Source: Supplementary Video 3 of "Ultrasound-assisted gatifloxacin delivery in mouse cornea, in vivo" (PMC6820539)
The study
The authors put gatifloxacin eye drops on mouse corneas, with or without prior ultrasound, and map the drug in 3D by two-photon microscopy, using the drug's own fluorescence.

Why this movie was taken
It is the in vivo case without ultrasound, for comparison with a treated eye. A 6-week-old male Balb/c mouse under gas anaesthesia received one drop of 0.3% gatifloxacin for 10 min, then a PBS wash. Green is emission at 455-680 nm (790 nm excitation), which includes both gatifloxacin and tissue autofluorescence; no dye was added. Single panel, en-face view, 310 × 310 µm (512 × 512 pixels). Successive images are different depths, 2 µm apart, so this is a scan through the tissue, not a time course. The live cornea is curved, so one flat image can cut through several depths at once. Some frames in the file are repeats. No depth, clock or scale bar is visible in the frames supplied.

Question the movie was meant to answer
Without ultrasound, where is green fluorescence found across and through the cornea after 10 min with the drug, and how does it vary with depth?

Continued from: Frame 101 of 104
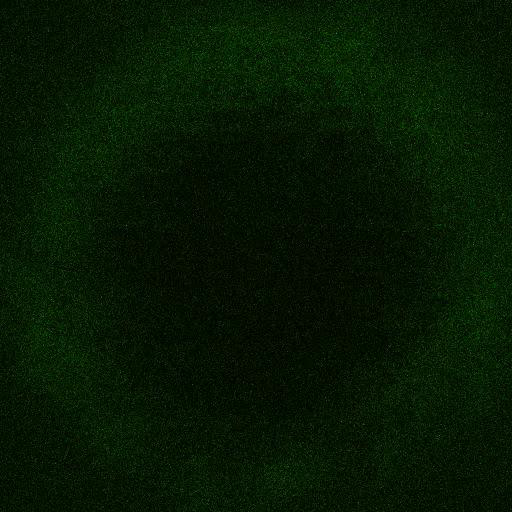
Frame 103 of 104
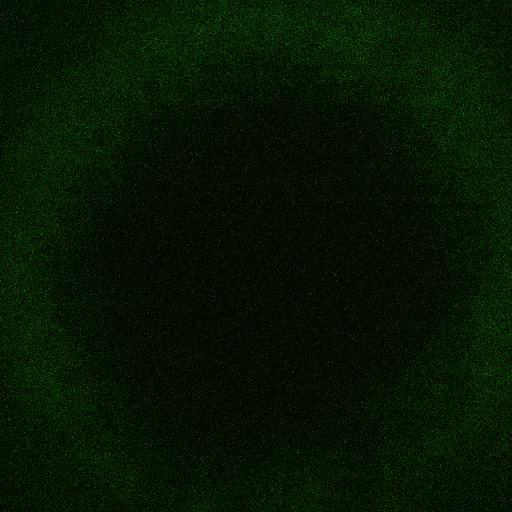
The endothelium now meets the focal plane further down the back slope of the cornea, leaving more of the field in what is probably aqueous humour. The dark interior has widened from about 190 to roughly 230–240 µm, and the faint ring has moved outward on all sides. On a back surface of about 1.3 mm radius, that is a drop of nearly 2 µm, one scan step, which further supports a thin curved sheet. The ring still shows no cell mosaic, so endothelium rests on its position and shape.

Near the end of the scan, strong fluorescence has appeared only in the superficial epithelial cells. The deeper epithelium, the epithelial base, scattered stromal cells and this last layer are all much weaker, and the stromal matrix weaker still, at about half the deeper epithelium. The interior of the ring is close to the empty-field level, so even that stromal signal is mostly real emission. This profile fits a surface barrier retaining most detectable gatifloxacin after 10 minutes without ultrasound. But NAD(P)H and flavins could supply much of the weak signal, and depth and saturation blur comparisons, so only an undrugged cornea could show how much drug passed.

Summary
The corneal epithelium guards the eye with flat superficial cells joined by tight junctions, known from other work to slow drug entry. This scan records position, not time; its distinct planes span 130 µm. The focus meets the dome's apex (frames 1–4), where superficial cells become intensely but unevenly fluorescent (frames 4–7). Their layer opens into a ring that moves down the slopes (frames 9–18), as a thin sheet over a curved surface should. The epithelium inside is much dimmer, with dark spots that repeat between neighbouring planes, probably wing-cell nuclei (frames 15–21), then a fine, probably basal-cell mottle (by frame 34). A second, weaker ring at 42–52 µm probably marks the epithelial base (frames 39–45). The stroma has a weak, even signal with sparse branched cells, perhaps keratocytes (frames 45–92). A last central patch, 110–116 µm down, opens into a ring (frames 92–103), probably the endothelium, around dark aqueous humour. Layer names rest on order, depth and shape, since no marker identifies them.

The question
The movie answers this partly. It shows where fluorescence lies: strong and patchy in a layer only a few micrometres thick at the surface (frames 4–17), with a sharp drop beneath (frames 7–10). From about 18 to 46 µm it is weak and nearly level (frames 18–41), apart from the slight haze at the epithelial base (frames 39–45). The stroma emits about half as much, almost constantly with depth (frames 52–87). The probable endothelium is about as bright as the deeper epithelium (frame 97), and the aqueous is nearly dark (frame 103). This fits gatifloxacin held mostly at the surface barrier. Earlier work with this drug in living mice found deeper layers close to autofluorescence 10–15 minutes after the drop (PMC4853790). The companion ultrasound-treated eye shows the same order of layers under a brighter, deeper-reaching surface signal. This movie alone cannot show how much signal is drug, because autofluorescence shares the band, bright cells saturate, depth may reduce signal and no undrugged cornea is included.

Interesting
Neighbouring superficial cells differ sharply: a polygonal cell about 40 µm across stands out and then saturates beside dim tissue (frames 5–10). Ageing cells with leakier membranes may take up more drug, or hold more native fluorophore. I am fairly sure of some difference, though slope exaggerates it, and unsure of the cause. Imaging the same cells before and after the drop, with a viability dye, would test this.

A weak curved layer lies near the epithelial base (frames 39–50), and a similar haze appears at about the same depth in the ultrasound-treated eye. It could be basal-cell mitochondria, sub-basal nerves or drug slowed at the basement membrane. I have moderate confidence in the layer, little in its identity. Spectral or lifetime imaging with nerve and basement-membrane markers could separate these.

The probable endothelium emits about twice as much as the stroma in front of it (frames 92–103). Mitochondrial NAD(P)H and flavins are likeliest; dense cells concentrating a little drug is possible, since this drug is known to collect inside corneal cells (PMC4853790). I am fairly confident it is endothelium. An undrugged eye, a drug time series and a ZO-1 stain would test these points.

